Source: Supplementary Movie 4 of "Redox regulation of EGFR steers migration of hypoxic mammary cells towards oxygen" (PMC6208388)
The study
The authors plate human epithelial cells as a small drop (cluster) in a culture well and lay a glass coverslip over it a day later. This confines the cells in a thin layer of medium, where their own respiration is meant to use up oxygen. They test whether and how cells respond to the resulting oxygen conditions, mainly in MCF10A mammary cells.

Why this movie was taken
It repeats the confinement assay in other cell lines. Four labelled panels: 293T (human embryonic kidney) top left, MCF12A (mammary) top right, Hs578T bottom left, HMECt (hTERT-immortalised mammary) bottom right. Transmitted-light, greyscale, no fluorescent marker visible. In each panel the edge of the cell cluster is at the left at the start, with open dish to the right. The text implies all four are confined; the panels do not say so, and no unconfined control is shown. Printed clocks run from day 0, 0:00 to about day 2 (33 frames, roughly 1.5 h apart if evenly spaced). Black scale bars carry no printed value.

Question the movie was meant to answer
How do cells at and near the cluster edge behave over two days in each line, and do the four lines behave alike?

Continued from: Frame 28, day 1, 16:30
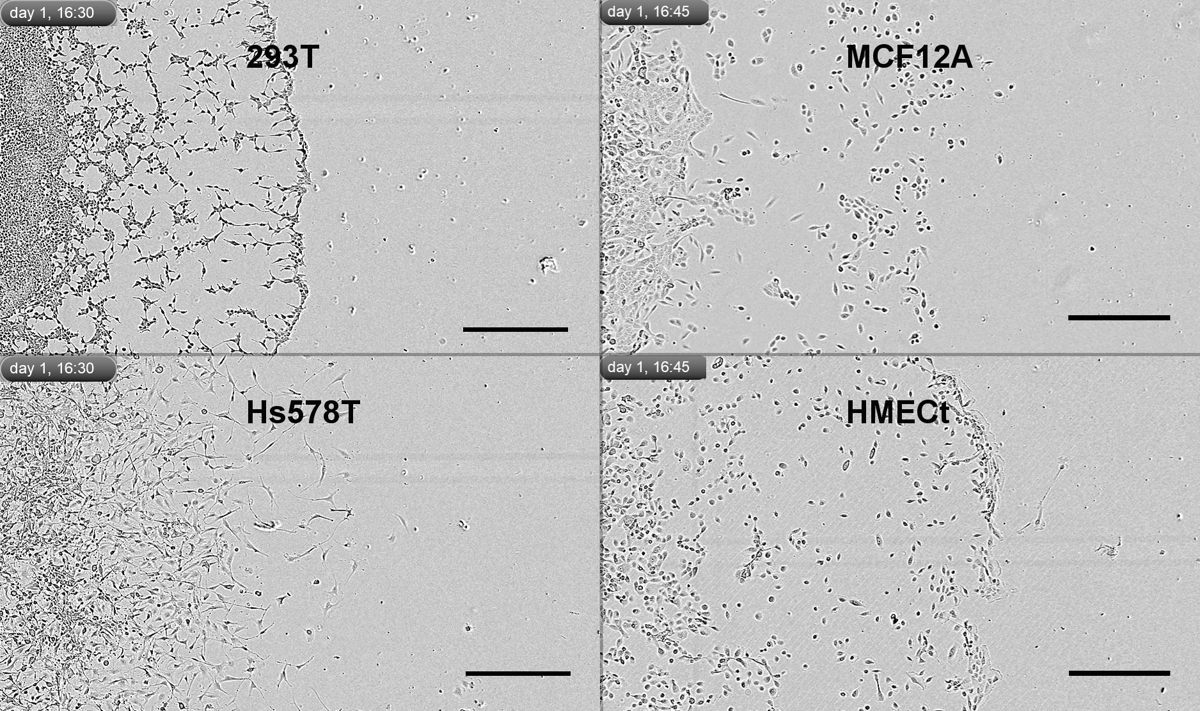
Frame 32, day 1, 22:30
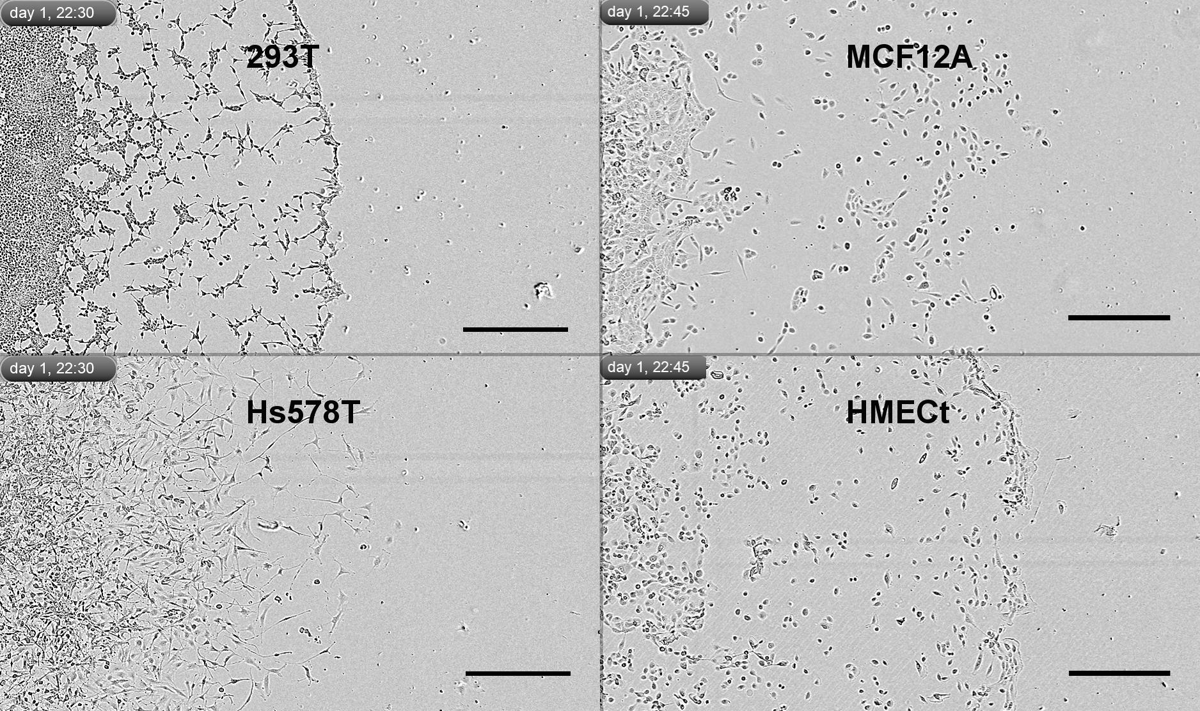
Outward migration persists, but cells are redistributing between the fronts and the zones behind. The 293T front gains about 0.3 scale bar, as before, with one flank slightly faster, so it is almost straight. Several strands that joined the row break into short pieces and star-shaped clumps, yet the row does not slow, so it is not being pushed through them. Its cells probably keep re-sensing a cue that moves with them, while those behind lose directional information. The dense mass expands only slightly.

MCF12A accelerates: its leading cells gain 0.5 to 0.7, while a trailing group barely moves, so the loose band broadens and scatters. Uneven motility or a shallower cue could explain this.

The HMECt front breaks at a second place. A wide gap opens within the former leading segment, while the older gap beside the hook narrows, leaving three pieces that are still roughly aligned and still gain 0.15 to 0.35. The two cells ahead part as their thread breaks, leave thin strands on the substrate and remain ahead of the front. One gains about 0.25 outward, while the other moves mainly along the edge, so cells beyond the band stay motile but are not uniformly directed outward. Hs578T gains about 0.2, still dispersed.

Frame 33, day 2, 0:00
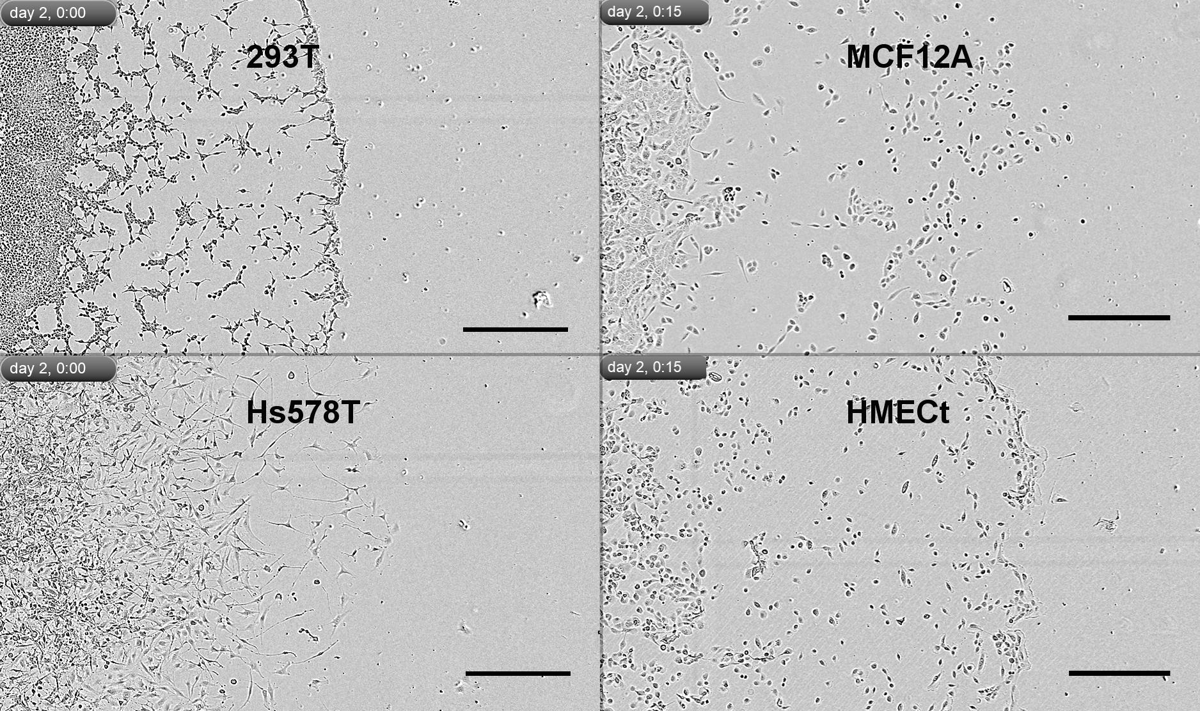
Outward migration is still under way when the movie ends. In these 1.5 hours the 293T row gains slightly under 0.1 scale bar, matching its earlier pace. The three HMECt pieces gain about 0.1, with the newer gap still open and the one beside the hook narrow. Behind the 293T row, a star-shaped clump remains almost fixed while its cells shift their protrusions, so cells there can still change shape but make little net progress. That fits a directional cue concentrated at the front, although low oxygen could also limit their motility. MCF12A's leading cells edge outward while a trailing group stays put; Hs578T barely changes.

Over two days, all four lines moved outward but not alike: 293T and HMECt formed bands, MCF12A a loose, late one, and Hs578T only a dispersed margin. A self-generated oxygen gradient probably explains the banded fronts best, but without oxygen measurements or an unconfined control here, other consumed or secreted factors remain possible. Outward spread alone is weaker evidence, since cells at any free edge can advance, so Hs578T's margin could also be ordinary dispersal.

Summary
Under the coverslip, a dense population should use up oxygen faster than it diffuses in from the glass rim, leaving cells at the margin in a gradient of their own making. If they move toward more oxygen and keep consuming it, the gradient travels with them. Oxygen is not shown here, but the movement fits. By day 0, 3:00, 293T had a nearly continuous front row and HMECt a dense band, each leaving sparse cells behind. The 293T row then advanced at a near-constant pace, about 0.05 scale bar per hour, to day 2, just over two scale bars in all. HMECt went about three, fastest between 3:00 and 7:30; its band broke by day 0, 22:30, the two pieces lined up again by day 1, 10:30 to 16:30, and a second break left three by 22:30. MCF12A gained only about 0.2 in the first 7:30, then sent out a loose band that sped up and scattered widely by day 1, 22:30. Hs578T spread by about two scale bars as dispersed, elongated cells, without a band.

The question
Cells at the edge move outward in all four lines, but not alike. 293T and HMECt form distinct fronts that separate from the cells behind (day 0, 13:30 to day 2, 0:00). MCF12A starts late and forms a loose, broadening band (day 0, 22:30; day 1, 16:30). Hs578T only extends a thinning margin. The movie answers clearly how the edges behave, though only one field per line is shown. It answers only partly whether the lines share one response, and not at all whether oxygen guides them: there is no oxygen readout or unconfined control here. The study's other movies help read it. In MCF10A, an unconfined cluster also advances, by nearly two of that movie's scale bars, but as a filled sheet; only the confined one sheds a band with sparse cells behind. Outward gain alone is therefore weak evidence, while the separated fronts of 293T, HMECt and MCF12A are the confinement-like feature. Hs578T lacks it, so this movie cannot exclude ordinary dispersal, although later work scores Hs578T as strongly migratory in the same kind of confined assay [PMC9667613].

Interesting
First, the 293T row leaves stretched cells behind yet stays nearly continuous for two days, and one break (day 1, 3:00) closes within 1.5 hours. Divisions in the row may replace lost cells; in confined Dictyostelium, models need division to keep such a ring going [PMC8378850]. I am fairly sure of the observation, unsure of the cause; nuclear tracking and blocking division would test it.

Second, MCF12A cells beyond the crowd behave in two telling ways. A pair divides in place into about five cells and loosens only as the band arrives (day 0, 19:30 to 22:30). A lone cell that leaves the band crawls about 1.7 scale bars outward in 12 hours, then turns along the edge once far ahead (after day 1, 10:30). Both would fit a cue present only near the crowd, but these are single examples. Tracking many isolated cells against a measured oxygen map would test it.

Third, MCF12A separates into compact, mobile cells and flat cells that stay at the dense edge (day 0, 13:30 onward). This could reflect different cell states or local oxygen and adhesion. The contrast is clear, its cause a guess. Replating each group, or staining for epithelial, mesenchymal and hypoxia markers, would help.

Fourth, HMECt cells behind the front become rounder and gather into cords, while 293T cells there form star-shaped clumps. Low oxygen may weaken spreading so that cell-cell adhesion dominates. I have low confidence in that; lifting the coverslip, or supplying oxygen without changing the medium, should reverse it if oxygen is responsible.

